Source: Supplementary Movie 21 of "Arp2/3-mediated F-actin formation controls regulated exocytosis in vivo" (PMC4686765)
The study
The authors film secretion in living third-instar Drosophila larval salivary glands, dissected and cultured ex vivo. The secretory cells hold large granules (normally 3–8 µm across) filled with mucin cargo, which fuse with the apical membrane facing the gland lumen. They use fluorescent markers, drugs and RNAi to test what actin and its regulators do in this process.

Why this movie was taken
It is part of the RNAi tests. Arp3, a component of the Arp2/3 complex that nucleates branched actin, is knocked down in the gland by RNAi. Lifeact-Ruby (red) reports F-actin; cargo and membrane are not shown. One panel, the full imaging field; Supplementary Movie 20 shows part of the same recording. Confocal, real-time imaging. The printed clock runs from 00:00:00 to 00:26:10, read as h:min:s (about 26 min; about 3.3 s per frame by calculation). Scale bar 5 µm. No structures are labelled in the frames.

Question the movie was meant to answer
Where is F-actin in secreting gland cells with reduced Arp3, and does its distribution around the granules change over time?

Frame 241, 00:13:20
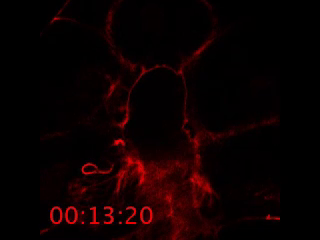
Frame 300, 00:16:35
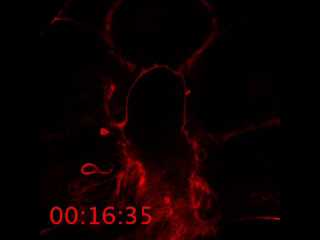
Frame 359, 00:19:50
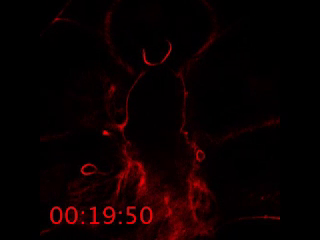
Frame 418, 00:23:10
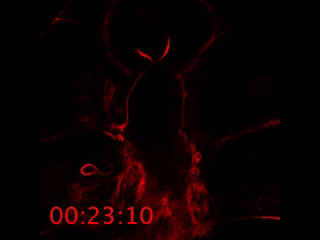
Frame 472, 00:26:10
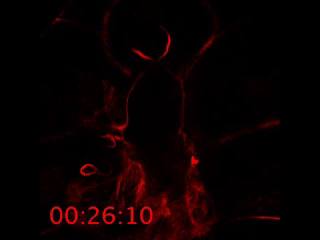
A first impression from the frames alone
An F-actin cup nearly 20 µm wide grows from the lumen side, then its base clears and its two flanks persist as separate arms. Seen: one arm appears by about 17:00 and a second soon after. The U brightens and lengthens to about 20:00. One arm then splays, the base narrows and dims, and two thick arms remain to 26:10, one lengthening and hooking inward. Known: a normal granule here is 3–8 µm and its coat surrounds it. Inference: this could be a coat on a giant fused compartment that spreads from the pore and clears behind its front, so actin stays on part of the surface and never forms a contractile shell. A fold of apical membrane entering the plane is the main alternative.

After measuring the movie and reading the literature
Partial actin cup on a giant granule
In one event, in a fly gland cell short of Arp3, actin spreads from the lumen side over what is probably one oversized secretory granule and then fades at the base without closing or contracting; the authors already print this event as a supplementary figure series.

The main limits come first. This is one event in one recording, in one optical section, without a cargo, membrane or myosin marker. Granule identity, full shape and contractility cannot be tested here, and none of the other recordings opened shows the complete sequence.

The cup itself is real. Above the lumen apex, an actin arm rises from the apical side, a second follows, and they form a U about 16 and later 18.5 µm wide. The right arm lengthens from about 7 to 17.5 µm in some 70 s and slowly reaches 21 µm. Both arms thicken and persist while the base falls from 50-65 to 17 grey levels. Drift is about 1.5 µm or less.

What the base loss means is less sure. The base never brightened as the arms did, and nearby apical cortex dims too. Yet the base halves at Movie 20 frame 200, well after the right-hand cortex at frame 84, so it is not simply the same decline. A front that clears actin behind it remains one possibility.

The best explanation is an oversized fused granule whose coat began at the apical membrane and stalled. In normal glands the paper shows apical actin opening at the fusion site and a cup then rising over the granule and closing within about 10 s; a normal coat can also be open at its base (Fig. 1d,e). The open base is thus a known stage. The size, the long duration and the failure to close are what Arp3 reduction seems to add. One giant granule at the same place in the Arp3 RNAi cargo movie supports this. A fold of membrane or a coat partly out of focus is not excluded.

Small coats in the same field speak against a simple rule. Of 4 followed, 3 shrink or condense and 1 loop persists for the whole 26 min. About 0.4 of the Arp3 message remains, so some function may be left. WASp RNAi gives 1 one-sided coat, which ends as a clump.

The authors already print this event: Supplementary Fig. 6d follows it for 10 min, base gap included, and the text calls the actin no longer homogeneous. A later paper reports stalled coated vesicles when Arp2/3 is inhibited. Only the measured order of arm growth and base loss, in a single event, is added here. The finding is therefore an accurate description of published data.

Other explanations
1. Apical membrane fold entering the plane (about 12%). For: one section, no membrane marker, and the base lies along the apical membrane. Against: lengthening from the lumen side with drift of about 1.5 µm or less. Needed test, z-stack with membrane marker, cannot be run.

2. Closed coat partly out of focus (about 15% for the open side or base gap). For: U-to-V change and late inward hook. Against: arms stay sharp while the base dims.

3. Base loss is only the general loss of apical actin (about 35%, compatible with the main reading). For: flanks dim too, and the base never brightened. Against: the base holds about 115 Movie 20 frames (some 190 s) longer than the right apical cortex before halving (200 against 84), and the arms' inner edges retreat. Only the right flank was tracked this way.

4. Merged compartments (about 15%). For: in Movie 19 two lobes with a line between them become one smooth body. Against: the paper reports no compound fusion in Arp3 RNAi.

5. Bleaching or scaling (under 5%). The arms stay bright; the loop's peak is stable although its sum falls.

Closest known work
Nearest: PMC4686765 (source; opened in passages, checks, and figures). Same event, printed in Supplementary Fig. 6d; normal apical clearing and directional recruitment in Fig. 1e. Left as new: only the measured order, arms first and base loss later, n = 1.

PMC10501449 (opened in passages): reduced Arp2/3 gives failed pore expansion or stabilisation, and at a high CK666 dose stalled coated vesicles with 0.5 µm pores. Same: stalling. Differs: normal-sized vesicles; no two-arm coat found in the passages read.

PMC10038153 (opened in passages): F-actin and Swip-1 clear at the fusion site, then coat. Same: clearing. Differs: not Arp3 loss.

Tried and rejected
My first draft said small granules with low Arp3 close and shrink; following 4 of them gave 3 that shrink or condense and 1 loop that does not, so the size rule was dropped. The triangular body never showed a clear ring. Hole area was useless at this resolution. A first box in the main movie cut off the cup's base. The second base measure has an unreliable start value. The WASp dome in Movie 27 is open to the lumen and is not a repeat. Skeleton lengths on the left include base pixels. Searches match titles and abstracts only.

